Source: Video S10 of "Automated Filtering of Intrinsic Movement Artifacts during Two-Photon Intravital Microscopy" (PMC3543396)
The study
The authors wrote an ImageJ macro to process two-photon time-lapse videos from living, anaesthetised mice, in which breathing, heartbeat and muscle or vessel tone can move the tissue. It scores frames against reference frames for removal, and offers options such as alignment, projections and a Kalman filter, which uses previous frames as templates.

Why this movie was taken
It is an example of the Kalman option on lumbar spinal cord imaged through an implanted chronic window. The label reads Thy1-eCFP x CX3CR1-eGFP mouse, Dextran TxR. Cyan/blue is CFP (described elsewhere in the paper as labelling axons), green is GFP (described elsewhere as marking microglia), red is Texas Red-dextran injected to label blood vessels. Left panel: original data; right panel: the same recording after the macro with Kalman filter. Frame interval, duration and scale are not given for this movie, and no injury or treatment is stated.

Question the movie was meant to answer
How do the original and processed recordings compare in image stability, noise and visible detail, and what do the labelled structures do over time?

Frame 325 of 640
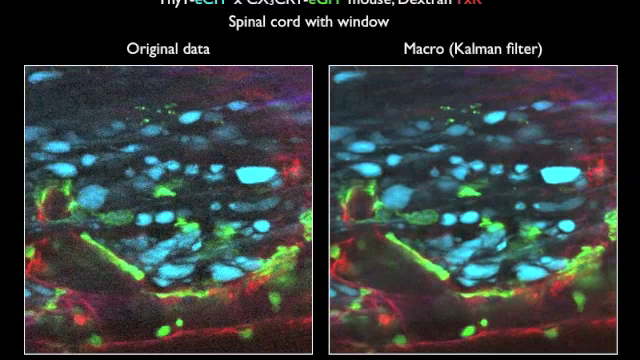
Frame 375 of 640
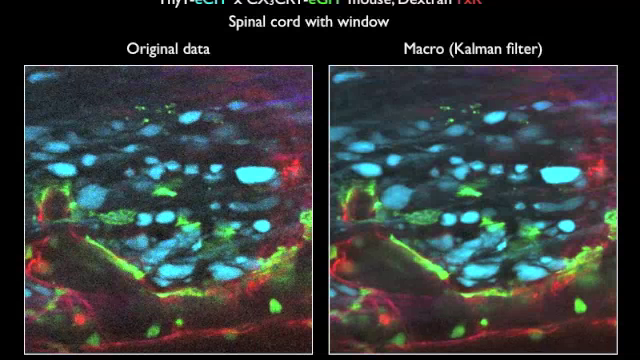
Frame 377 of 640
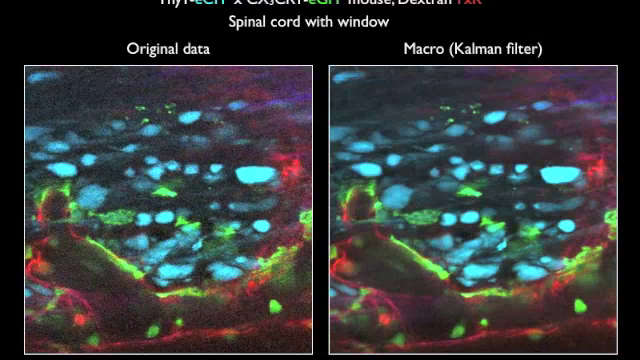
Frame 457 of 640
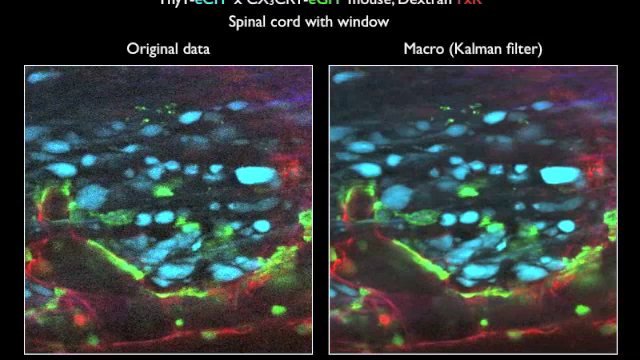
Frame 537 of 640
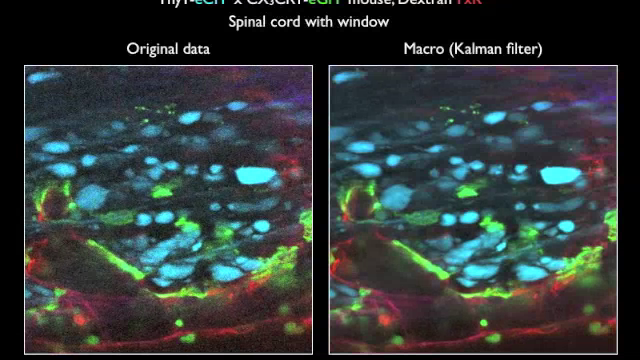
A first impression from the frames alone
Successive CX3CR1-GFP cells follow one border in the same direction. Three GFP cells use the same border and all travel the same way. The first appears beside the small round GFP body and crawls off after about 325. The second is followed for most of the rest of the movie, passes that body at about 567 and continues. The third enters from the edge and stops. CFP swellings and the small body hold still, so tissue drift is not the cause. Shared direction suggests a guidance cue, such as flow, a chemokine gradient or a channel-like space. Monocytes are known to crawl on endothelium, but against flow, with flow and without flow predict different cell types. With only three cells, chance is possible.

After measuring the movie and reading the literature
Three immune cells drift leftward along one border
In a living mouse spinal cord, one round green immune cell crawls about 100 pixels along a dye-stained border and two others move about 13 and 21 pixels the same way, but two neighbouring cells move the other way and one stays still, so the movie gives no good evidence that anything is steering them.

What cannot be tested comes first. Whether a cue steers these cells depends on flow, depth, the nature of the border and many tracks; the movie supplies none, nor a scale or interval.

The dark zone outside the CFP axons holds a thin dextran-stained line, with rounded GFP cells near it. Three of three that move along or beside it go left. One is impressive: an unbroken kymograph trace in unprocessed data, 100 pixels over frames 241-639, all seven measurable 40-frame steps leftward. The small round body varies by a third of a pixel and CFP drifts less than one, so the cell migrates. It passes that body near frame 565. A second, entering from the right, moves 21 pixels and stops near frame 531.

The remaining cell, the first to appear, is weak support. It moves 13 pixels left, angles off the line and dims out. A body brightens near that place after frame 597, with no settled direction, so 'leaves the plane' is as good as 'crawls off'. Nor is there one track: this cell is on the axon side of the line, the others on the outer side or close to it.

Direction therefore rests on three cells. Three of three has a two-sided chance of 0.25, and the border was chosen afterwards. Two other tracked cells in the compartment go right, by 24 and 19 pixels, making 3 to 2. A border cell at the left end stays still. Evidence against my reading also exists: neither rightward cell is on the border, one of them takes two leftward steps, and the other is early, when focus and dye were changing. A cue confined to the line is unsupported, not refuted.

Similar movement was not found in S9, S2 or S4 with the detector that found these cells, though none shows this border. The paper's figures that I opened come from other recordings or preparations, and the text uses this clip to show noise reduction. CX3CR1-GFP monocytes crawling both with and against flow in mouse spinal cord vessels are published, and flow-independent patrolling in microvessels is reviewed.

I read this as ordinary phagocyte crawling, at about 70%, with one cell following an edge. What is seen is movement of three cells; identity, vessel side and cause are inferred. Little is left as new.

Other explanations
1. Contact guidance: the border sets the axis but not the sense. Overlaps the best explanation; about 50% for cell 2. For: 100 px along the line. Against as a general rule: 1 of 3 cells (cell 1) leaves the line.
2. Directional cue (flow, chemokine, channel) confined to the border: about 12%. For: 3 of 3 movers left, 14 of 14 measurable moving steps left (steps within a cell are not independent). Against: n = 3, different sides of the line, unequal speeds, one stops, one border cell stays put. Deciding tests (flow, many tracks) cannot be run.
3. Separate objects fading in and out at depth: about 3% for cell 2 (continuous kymograph). Unresolved for cell 1, which enters and leaves the plane; the body after frame 597 may be the same cell (about 40%). If cell 1 is discounted, 2 of 2 remain, probability 0.5.
4. Tissue or focus drift: under 3% for frames 261-637. Focus or dye changes before about frame 150 are visible.
5. Kalman ghosting: excluded.

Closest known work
PMC5332504 (opened by passages) is nearest: CX3CR1-GFP monocytes crawling in mouse spinal cord vessels under two-photon; rare in naive mice, more after CFA or EAE; displacements to about 100-200 um; about 20-35% against the bloodstream. Same: reporter, organ, crawling, direction. Differs: intraluminal with known flow and many cells; here lumen, flow and disease state are unknown and n = 3. Left as new: only that three cells at one border agreed in direction, which chance covers.
PMC5742122 (opened by passages): patrolling at 9-17 um/min in venules and dermal vessels, mostly flow-independent in microvessels, downstream bias in arteries.
PMC7824803 (opened by passages): round motile LysM-GFP cells, often perivascular, in spinal cord through a window after injury.
PMC5387098 and PMC11014502: search results only, not opened.

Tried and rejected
As causes of cell 2's movement: drift, Kalman ghosting, and serial fading objects, rejected. Splices: four near-zero frame differences; largest differences recur every 120 frames from 119, as keyframes would.
Failures of my own measures: the whole-field linker on the original panel did not return cell 3 as a mover; the Kalman-panel run did and the seeded tracker did in both. Cell 1 tracking after frame 413 locks onto noise and was dropped. Cell 2 before frame 241 is near background, so its origin is unknown. Tracking of the late body before frame 609 is contaminated by cell 2. Detector positives in S11 (7 over 15 px) are mostly upward shifts of many objects and were treated as noise or drift, not proven so. S7 was not measured.

